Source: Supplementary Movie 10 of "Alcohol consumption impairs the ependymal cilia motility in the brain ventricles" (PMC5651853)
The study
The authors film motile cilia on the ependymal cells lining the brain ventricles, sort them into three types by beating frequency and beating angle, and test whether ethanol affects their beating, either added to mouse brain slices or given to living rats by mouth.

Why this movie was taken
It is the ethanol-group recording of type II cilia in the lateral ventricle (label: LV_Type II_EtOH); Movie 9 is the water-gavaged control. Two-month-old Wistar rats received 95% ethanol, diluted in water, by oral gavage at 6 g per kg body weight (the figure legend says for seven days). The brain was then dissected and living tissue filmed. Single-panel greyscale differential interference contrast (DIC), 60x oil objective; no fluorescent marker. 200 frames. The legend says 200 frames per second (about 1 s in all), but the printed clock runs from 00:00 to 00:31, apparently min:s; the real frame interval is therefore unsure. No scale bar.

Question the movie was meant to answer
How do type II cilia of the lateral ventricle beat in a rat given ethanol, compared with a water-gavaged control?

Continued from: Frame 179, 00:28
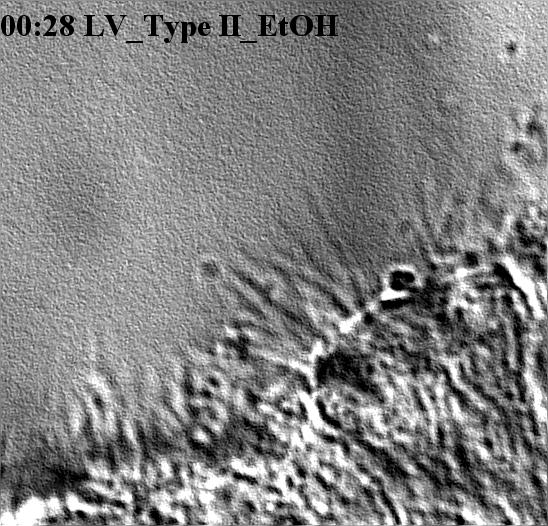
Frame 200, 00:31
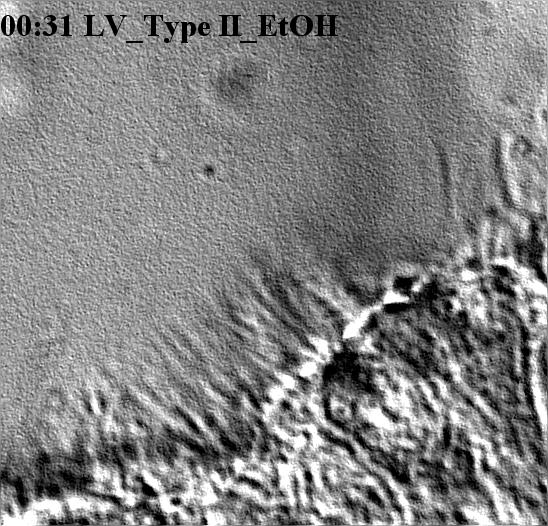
The ependymal cilia are still beating as the recording ends, and the out-of-phase groups finish nearly in register. Foot cilia unfold from their curled cluster into oblique shafts while the flank forms a steeper comb. Flank shafts later lengthen, straight and low, over a short, bunched foot, then hook at their tips as the foot looks almost bare. Within about three frames both groups extend as one parallel array, so the bareness was cilia lying low or out of focus, not cilia lost. Foot and flank had held their phase relation within about 40° for most of the recording, and it seems to slip only in these last frames. That fits separately driven axonemes coupled weakly through the fluid, though the shared rhythm is faint here.

Beyond the crest, one long, gently curved shaft now stands apart. The bright body is still in its patch over the flatter tuft until it fades near the end, so it has been held there since the start.

Throughout the recording, bending persists without visible stalling, implying working dynein and enough ATP after ethanol treatment. Foot and flank beat near 60 Hz at 200 frames per second. Whether frequency or angle is subtly reduced cannot be judged without controls.

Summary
Ependymal cells line the lateral ventricle and move cerebrospinal fluid with motile cilia, which bend because dynein, burning ATP, slides neighbouring axonemal microtubules. Here cilia beat from 00:00 to 00:31 without visible stalling, while the domed surface beneath them largely held its place. On the dome's near flank they alternated between long, straight shafts and steep, curled or bunched postures. Cilia on the flatter stretch rose and fell, and those beyond the crest cycled between upright shafts and curved fans.

Postures at the dome's foot, on mid-flank and on the adjoining flatter stretch recurred about every 3.3 frames. Likenesses seen nine to eleven frames apart (00:14, 00:19, 00:23) are therefore about three beats apart. Neighbouring groups often differed in phase, but no travelling wave was established, because three frames per beat cannot show which group leads. Particles and probable detached cells crossed the fluid (00:10, 00:16, 00:19 to 00:21), consistent with ciliary stirring, although bath currents could contribute and flow direction was never clear.

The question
The movie answers only partly. Type II cilia from this ethanol-treated rat remain long, mobile and rhythmic, so ethanol did not abolish beating here. At the stated 200 frames per second, the foot and flank beat near 60 Hz, easing from about 62 Hz early to 57 to 59 Hz later, and a weaker rhythm near 46 Hz appears beyond the crest. The printed clock would make 60 Hz barely 2 Hz, far below the 36 Hz reported for rat ependyma at 37 °C [PMC3555703], so it probably marks slowed playback.

The water-gavaged control movie carries the same clock and is itself uneven: one tuft beats near 26 Hz, while weaker rhythms near 42 and 65 Hz occur elsewhere. Ethanol cilia are thus not visibly slower in this pair, although the movie's legend reports decreased beating. Shafts in the flank and foot tufts changed average tilt by about 25°, against about 40° in the slow control tuft; other control tufts overlapped (about 25 to 40°). That tilt is not the full beating angle, and one recording per group cannot separate ethanol from local variation.

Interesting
First, the foot, mid-flank and nearby flatter cilia share one rhythm, with foot and flank mostly within about 40° of a constant phase relation until about 00:28 and an apparent slip near the end, while cilia beyond the crest seem slower. Hydrodynamic coupling within a patch could explain this, but so could similar intrinsic rates; confidence is moderate for the shared rhythm and low for the slip. Faster filming with phase maps, repeated in more viscous medium, would test it.

Second, one bright body stays just above the flatter tuft from 00:00 almost to 00:31, shifting by less than half a cilium's length and fading in and out of focus. It is probably a particle stuck to cilia tips or a swollen tip; confidence is moderate that it is one body, low about its identity. Membrane dye and several focal depths would distinguish these.

Third, a rounded body stays on the dome near its crest throughout, and its ring sharpens late as the dome's apical rim also comes into focus. Attachment is likely; its identity is uncertain. It could be an apical bleb, reflecting dissection or ethanol stress, an attached cell or debris. Membrane and nuclear dyes, a viability stain and counts in both groups would help.

